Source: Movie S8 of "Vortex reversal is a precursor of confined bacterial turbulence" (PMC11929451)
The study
The authors confine concentrated suspensions of swimming Bacillus subtilis (strain 1085) in isolated cylindrical wells, 30 µm deep and of many slightly different radii, to test how well size affects collective motion.

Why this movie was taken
It shows the flow in one well; the listed caption gives its radius as 48.8 µm. The well was filmed through a 10× objective at 50 frames per second for 150 s. No fluorescent marker is described. Arrows are local bacterial velocities measured by particle image velocimetry; some arrows spill outside the wall because of the analysis. A red and blue tint over the image appears to be vorticity (local rotation), the two colours being opposite signs; which is which is not stated in the text. The caption instead describes yellow and green arrows coloured by vorticity sign, but the arrows seen here are green, so the match between file and caption, and the playback speed, are not certain. Single panel; printed clock 0.00 to 149.80 s; scale bar 20 µm.

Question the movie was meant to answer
How is the collective flow in a well of this size organised, and does it change over time?

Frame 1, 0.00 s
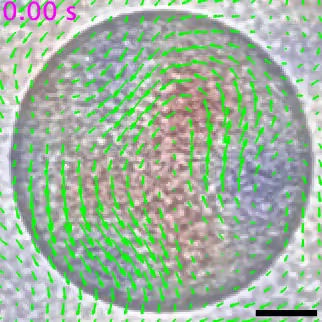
Thousands of *Bacillus subtilis* cells are packed into a well about 49 µm in radius and 30 µm deep, too dense to resolve individually at 10×, so the grainy texture is the crowd itself. Each cell is a rod driven by a bundle of rotating flagella that pushes fluid backward as the body pushes forward. At this density, neighbours align by bumping and through the flows they generate, so they move as streams and swirls with no outside drive. In unconfined suspensions these swirls constantly form and decay, typically over tens of micrometres. A wall makes cells swim along it and forces the flow to close on itself. The experiment asks whether a well this size, probably wider than one natural swirl, holds a steady rotation or lets it reorganise.

At the start, the bacteria share one lopsided counterclockwise circulation: they stream up right of centre, turn leftward across the top and descend along the left side. One sign of vorticity fills the middle, matching this rotation, while patches of the opposite sign lie nearer the wall, where the jets shear against slower suspension. Cells along the right edge show little net motion, so the rotation does not engage the whole well evenly. One frame cannot show whether this state lasts.

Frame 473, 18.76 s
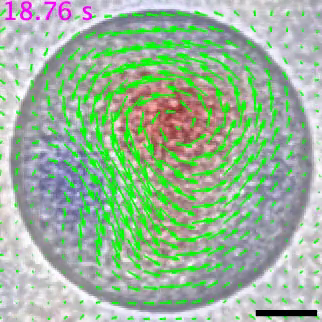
The bacteria do not keep one rotation: over about 19 s the circulation breaks up, recovers, reverses and returns. By 1.4 s the first lopsided swirl has given way to a jet crossing the well between opposite-signed swirls. Counterclockwise rotation then spans most of the well again, from about 4 to 8 s, before dividing into two like-signed swirls beside a clockwise one (8.40 s). Handedness flips near 12 s, and by 12.6 s a clockwise vortex dominates the centre. A strong counterclockwise swirl below it challenges this around 14.8 s; clockwise rotation leads again from 15.7 to 17.1 s. By 18.76 s a strong counterclockwise vortex has replaced it, sharing a fast downward stream with a smaller clockwise swirl at the left wall.

So patches of opposite rotation can grow into the leading vortex. Well-aligned streams of pusher swimmers are known to be unstable to bending, so the jets probably buckle and feed the weaker swirl. Cells need not reverse their motors; turning with their neighbours would suffice. These unequally spaced reversals do not establish a regular rhythm.

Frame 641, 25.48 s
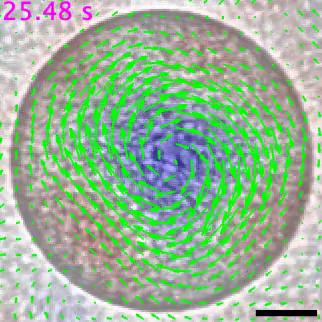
The bacteria switch from one well-wide rotation to its mirror image in under 6 s, passing through a disordered state of several vortices. By 19.88 s the counterclockwise vortex has absorbed nearly the whole crowd, but about a second later it has shrunk to the left side and a clockwise patch has appeared beside it. By 22.12 s the pair drives an upward jet between them. Clockwise rotation then leads, first at the left, then as two like-signed vortices at 24.36 s, which by 25.48 s have given way to one centred clockwise vortex, probably by merging.

Both well-wide states carry weak opposite vorticity around the rim, as expected where wall drag slows the stream. Neither handedness therefore seems built in. The round wall probably favours one closed circulation, while the bending instability keeps breaking it, so that in a well this wide rotation forms but does not hold. Regular timing remains unproven.

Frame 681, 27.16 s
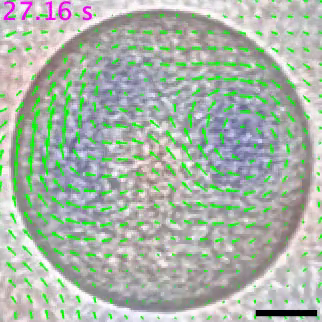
The bacteria spin the clockwise vortex up to a peak and then lose it from the inside within about a second. Rotation is fastest and the core most intense around 25.8-26.0 s. By 26.60 s the core has hollowed out, leaving like-signed patches off centre. At 26.88 s three weak clockwise swirls surround a nearly still middle with faint opposite vorticity. By 27.16 s the two on the left have blurred into one band, the right-hand swirl remains distinct, and a modest stream runs up and leftward between them. The outer stream still runs clockwise, strongest along the left wall, so this is a breakdown but not yet a reversal.

At this scale fluid has virtually no inertia, so flow fades as soon as the cells' pushes stop adding up. Bending of the aligned streams probably scrambled their directions; a coordinated motor shutdown is unlikely. Cells tilting along the well's depth could also reduce the measured in-plane flow. The central counter-rotation could seed the opposite swirl.

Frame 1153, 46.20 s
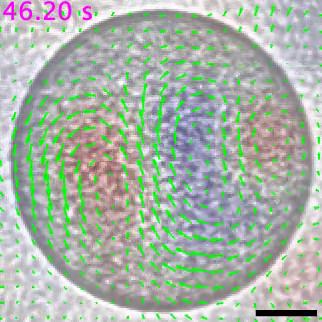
The bacteria keep alternating between one dominant vortex and several side by side. The faint counter-rotation in the failing clockwise vortex was probably a real seed: by 27.44 s a counterclockwise swirl has formed there, and at 28.28 s it is an intense partner below a clockwise one, with a leftward jet between them. It leads only briefly. By 29.40 s it has faded and clockwise rotation has recovered, so the weak counterclockwise swirl inside that stream at 30.24 s is a new one. At 33.60 s a counterclockwise swirl sits between two clockwise ones, and by 36.68 s clockwise rotation leads again. Counterclockwise rotation then holds most of the well from about 38 to 41 s and breaks into a mosaic by 41.7 s. About a second later a fast upward jet runs between a counterclockwise swirl and a clockwise partner (42.84 s). Clockwise rotation leads at 43.96 s, and now three weaker, elongated swirls alternate across the well, the mirror image in sign of 33.60 s.

In both triplets neighbouring swirl centres lie roughly 25-35 µm apart, perhaps the crowd's preferred swirl size. This well therefore has room for at least three, so confinement probably cannot hold them in a single rotation.

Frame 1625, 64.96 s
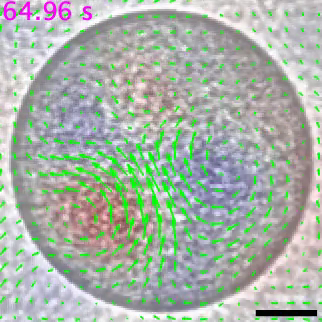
The bacteria favour clockwise rotation in much of this interval but cannot hold it. At 49.28 s counterclockwise rotation occupies the middle, flanked by clockwise swirls, the reverse of the 46.20 s triplet. Clockwise rotation takes over near 51 s and keeps a net lead until about 56.6 s, though a counterclockwise band cuts through the middle at 53.20 s before an intense clockwise core forms at 55.44 s. Handedness then flips every second or two: a strong counterclockwise vortex lies at the lower left by 57.96 s, clockwise rotation spans most of the well by 58.80 s, a counterclockwise column fills the middle around 60 s, and clockwise rotation leads from the right by 61.88 s.

Now a compact counterclockwise swirl and a weakened clockwise one share an upward jet that fans left and right below a nearly still upper region. Splaying cells there probably push in conflicting directions and cancel the flow. The pair's centres sit nearly 40 µm apart, so swirl spacing is somewhat looser than in the triplets. The lead changes after very different waiting times, which favours irregular switching, probably set by when each stream happens to bend.

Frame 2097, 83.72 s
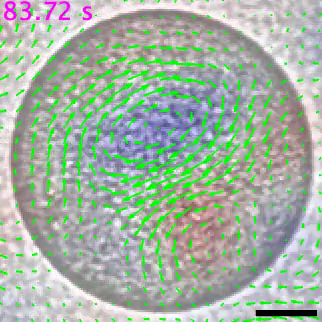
The bacteria spend this interval mostly as counter-rotating pairs sharing a fast stream, with only brief spells in which clockwise rotation dominates. The upward jet has given way by 68.04 s to a leftward stream between clockwise rotation above and counterclockwise below. An intense clockwise vortex takes the upper left at 69.44 s and, by 71.12 s, hugs the left wall beside a diagonal counterclockwise band. The main jet runs up at right of centre at 74.48 s; a weak clockwise circulation then spans the well near 76 s. The jet runs down by 77.56 s and left by 80.64 s, when both swirls are strong. Now the clockwise swirl stretches across the upper well, its partner is small, and their jet slants down and left.

A jet meeting the wall must turn back along it on one or both sides, which probably sustains the pair until bending redirects the stream. Partners repeatedly sit about 30-35 µm apart, so two fit comfortably here. The last pair is not the one seen at 80.64 s simply turned: around 82.3 s the counterclockwise swirl divides in two, and a new clockwise swirl rises at the lower left. Pairs can therefore be replaced as well as redirected.

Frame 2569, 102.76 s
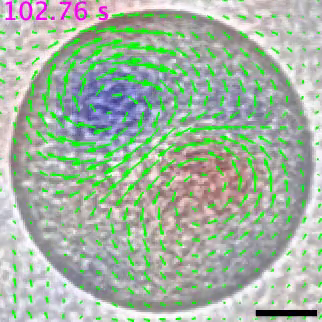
The bacteria change handedness several times, passing through a crowded multi-vortex state and two lulls. Clockwise rotation fills most of the well at 84-86 s, counterclockwise rotation leads weakly by 87.08 s and sweeps most of the well at 90.16 s. Within about a second an intense clockwise vortex occupies the centre (91.28-92.1 s). It in turn breaks up, and by 93.24 s a new counterclockwise core is hemmed in by three clockwise swirls about 28-40 µm away, so more than three can fit. At 96.32 s clockwise patches surround a nearly still middle while a fast stream still climbs the left wall. Cells there are still pushing, so the quiet middle probably reflects disordered headings rather than failing motors, as in the earlier collapse.

A strong pair follows by 97.16 s with its jet running up. The jet then swings clockwise in steps, to upper right by 99.68 s, right at 100.5 s, down at 101.1 s and now down and left, while the partners stay roughly 30 µm or more apart. This favours turning of the pair over a sudden replacement, although flow weakens midway and swirls partly reform. The flow remains vigorous, so oxygen shortage is not evident, and the disorder probably arises from the flow itself.

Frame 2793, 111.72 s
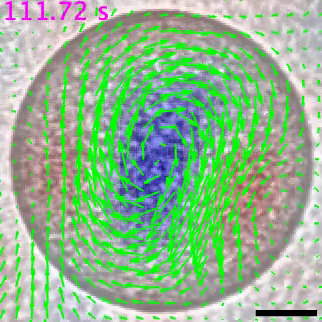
The bacteria reverse handedness twice in about 7.5 s, passing each time through a multi-vortex state. The pair gives way by 104.16 s to a clockwise circulation across most of the well. At 105.84 s counterclockwise rotation has appeared near the top, facing two clockwise swirls across a rightward stream. It stretches into a diagonal band at 107.24 s and leads most of the well by 108.64 s. At 110.32 s it is weak and crowded by clockwise patches; by 111.72 s an intense, elongated clockwise vortex holds the centre, with opposite vorticity where its side streams slow toward the walls.

This recovery within 1.4 s suggests the motors kept working during the lull and the cells' pushes simply realigned. Flanking swirls probably grow as the main streams bend, then merge into the opposite rotation.

The counterclockwise lead lasts about 4.5 s, longer than most earlier spells, so this quick double reversal does not by itself make a repeating cycle.

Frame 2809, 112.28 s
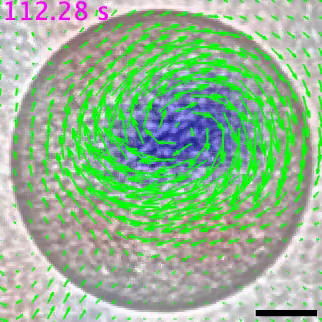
The bacteria keep their clockwise rotation, but its elongated core turns bodily in the same sense, swinging its long axis through most of a quarter turn in 0.56 s. The core runs nearly top to bottom at first, lies diagonally by 112.00 s and is now almost crosswise, about 10 µm nearer the upper right. The flanking opposite vorticity turns with it: the patch at the right passes through the lower right to below the core, and the left one moves toward the upper left. Fast streams now run down beside the right wall and leftward beneath the core, while cells near the bottom wall fall nearly still.

The vortex probably carries and rotates its own cells, so their pattern of pushing, and the stretched flow it drives, turns as well. Cells realigning in place could give the same appearance. Such carried rotation could also have contributed to the earlier clockwise swing of the pair's jet before 102.76 s, though that took several seconds and passed through weak flow.

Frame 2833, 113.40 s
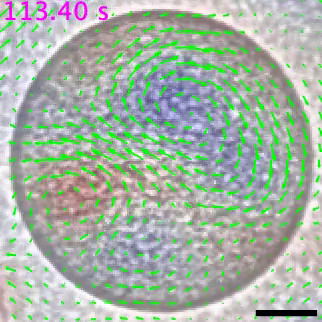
The bacteria pass from one clockwise vortex into a jet with swirls on either side, and the flow then fades sharply. The core's long axis keeps turning clockwise, though more slowly at first, while opposite vorticity moves from below the core to the left wall. By 112.84 s an intense upward stream is squeezed between the two; by 113.12 s it has bent toward upper left and a counterclockwise swirl has formed at the lower left. By 113.40 s the stream runs into the left wall, speeds have dropped across the well, and a faint clockwise patch lies at the bottom.

The stream turned by roughly 50-65 degrees in about 0.56 s, counterclockwise, against the core's rotation. Carried rotation of the pattern, which I suggested for earlier jet redirections, therefore cannot explain this one; bending of the aligned stream fits better. As the bend grows, cells' pushes probably stop adding up, so flow weakens, as in earlier collapses. Clockwise rotation still leads, so this is not yet a reversal.

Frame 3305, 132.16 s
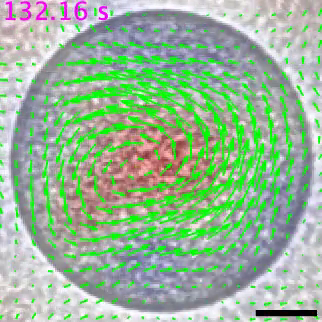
The bacteria return to one counterclockwise rotation across most of the well, but the collapse does not reverse them directly. Clockwise rotation first recovers, spanning most of the well near 114.8 s, and still leads at 116.48 s with strong streams up the left side and leftward along the bottom. A counterclockwise swirl then appears right of centre, in the quiet interior, by 116.76 s. It grows at the upper right by 117.60 s, passes along the top and stands left of centre by 119.56 s. It sweeps most of the well around 121 s, then shares an upward and rightward jet with a clockwise partner at 122.64 s. A compact clockwise vortex dominates the lower left at 126.00 s, but by 127.12 s an intense counterclockwise vortex has taken over; it leads from the right at 129.08 s, fragments near 131 s and now spans the well again, with opposite vorticity near the rim.

Cells along the right wall are sluggish at 116.48 and 119.56 s but stream upward at 117.60 s and again by 121.5 s, so their motors had probably not failed; disordered or conflicting headings could have cancelled the flow. The vigorous final vortex shows no lasting fatigue.

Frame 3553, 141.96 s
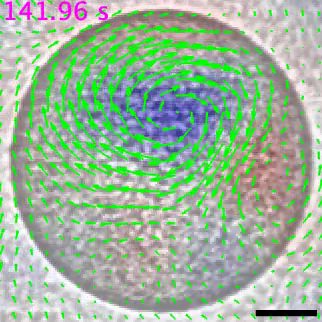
The bacteria reverse to clockwise rotation and then lose and rebuild it. By 133.84 s the counterclockwise vortex has been replaced by two weak remnants near the side walls, with clockwise vorticity and an upward stream between them. Counterclockwise rotation strengthens once more at the left (134.96 s), wrapped by a clockwise crescent; that crescent probably gathered into the intense clockwise vortex seen at 135.52 s, beside a fast jet. By 137.20 s this vortex has weakened and stretched toward the lower right. At 138.88 s a compact clockwise vortex sits near the upper left wall. A counterclockwise swirl below it then grows until it leads briefly at 139.44 s. By 140.56 s it has gone and two clockwise swirls alternate with two counterclockwise patches; these clockwise swirls join within about half a second. Now one strong clockwise vortex fills the upper well, while cells below show little net motion.

Breakdown into several swirls therefore need not flip the handedness for long: the outcome probably depends on which swirls merge or grow as the streams bend. The clockwise spell lasts only about 3.5 s before it lapses, and the lapse is under a second, so the spells are very unequal.

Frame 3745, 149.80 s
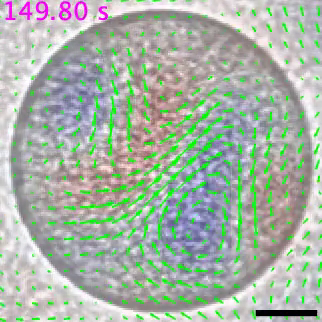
The bacteria keep clockwise rotation in the lead at first, then share the well between two swirls, break into a mosaic and end the recording without one well-wide rotation. Cells in the lower well, nearly still before, form a counterclockwise partner by 143.36 s, and the two swirls squeeze an intense leftward jet. The pair is strongest near 144.20 s, when its two senses balance, so the clockwise lead ends there about four seconds after it resumed. By 145.88 s the jet slants and clockwise rotation leads again, but only for about a second.

By 147.28 s speeds have collapsed and at least four weak swirls of alternating sign share the well, probably because the bending jet scrambled the cells' headings. By 148.40 s clockwise rotation has replaced the counterclockwise swirl at the left, at 149.24 s a counterclockwise vortex holds the centre, and by 149.80 s the lower-left stream has reversed to rightward, feeding a jet toward the upper right. Such local reversals within 1.4 s suggest realignment of working swimmers. Over 150 s, this well thus hosts one, two or several swirls in turn, with no lasting handedness.

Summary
Densely packed *Bacillus subtilis* push fluid with their flagella and align with neighbours, so the crowd drives its own streams and swirls. The wall turns these streams back on themselves. Aligned streams probably bend through their own activity, breaking each rotation and feeding swirls of the opposite sign.

The cells began in a lopsided counterclockwise circulation, which broke up and then spanned most of the well again from about 4 to 8 s. They rotated counterclockwise across nearly the whole well at 19.88 s, then clockwise by 25.48 s after passing through several vortices. That rotation hollowed out within about a second (27.16 s). Later they changed among triplets (33.60, 46.20 s), counter-rotating pairs (80.64, 102.76 s) and broad single vortices (counterclockwise at 90.16, 108.64 and 132.16 s; clockwise near 85, 91.6 and 141 s). Near 112-113 s an elongated vortex turned bodily, then gave way to a bending jet and weaker flow. A mosaic formed at 147.28 s, and the flow was still unsettled at 149.80 s. Vigorous flow kept returning and did not decline over the recording, so exhaustion is unlikely to explain the lulls.

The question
The movie shows that this well holds no permanent rotation: the bacteria form one well-wide vortex of either handedness, a counter-rotating pair, or three or more swirls, and change among them within seconds. Each handedness has the net lead about half the time, and no well-wide spell lasts beyond about 5 s. The clearest evidence is the reversal from 19.88 to 25.48 s, the flip from 90.16 to 91.28 s, the pair at 102.76 s, the two reversals between 104.16 and 111.72 s, and the final mosaic.

Switching looks irregular. Sampled every 0.28 s, the inner rotation loses memory of itself in roughly 1.4-3 s, and no period stands out; a steady 6 s rhythm carrying about a tenth of the variation would have been found. A weaker or much faster rhythm remains possible.

Companion recordings suggest radius matters. A well about 44-45 µm in radius keeps one rotation throughout its 150 s, one near 47 µm switches slowly, and one near 49 µm changes faster. This well measures 49-50 µm, the largest of the four, so it may be the listed 49.5 µm turbulent well rather than the 48.8 µm one; the match is not certain. In 22 µm deep wells, another *B. subtilis* strain formed single swirls up to 90 µm in diameter and several from 112 µm (PMC8112864); this well, about 99 µm wide, falls between.

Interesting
1. The vortex core fails before the rim: at 26.60-27.16 s the middle stalls while cells still stream along the left wall. The wall may preserve alignment after the interior disorders. The stall is clear, the cause uncertain. Sparse fluorescent cells, imaged at several depths, would separate disordered headings from cells tilting out of plane.

2. The elongated core turns clockwise at 111.72-112.28 s, and a pair's jet swings clockwise from 97 to 102.8 s, but another jet bends counterclockwise at 112.84-113.40 s. Carried rotation and stream bending may be separate routes to reorganisation. I am confident of the motions, less so of the mechanisms. Full-rate velocity fields with tracked cell orientations could test this.

3. Nearest swirl centres usually sit about 25-37 µm apart, comparable to the 30 µm depth. Depth or the crowd's own interaction range could set this spacing; in thick layers of another suspension, flow scale grows roughly as the square root of layer thickness (PMC11481389). My confidence is good for the range and low for the cause. Varying depth and swimming speed separately, at fixed radius and density, would distinguish them.

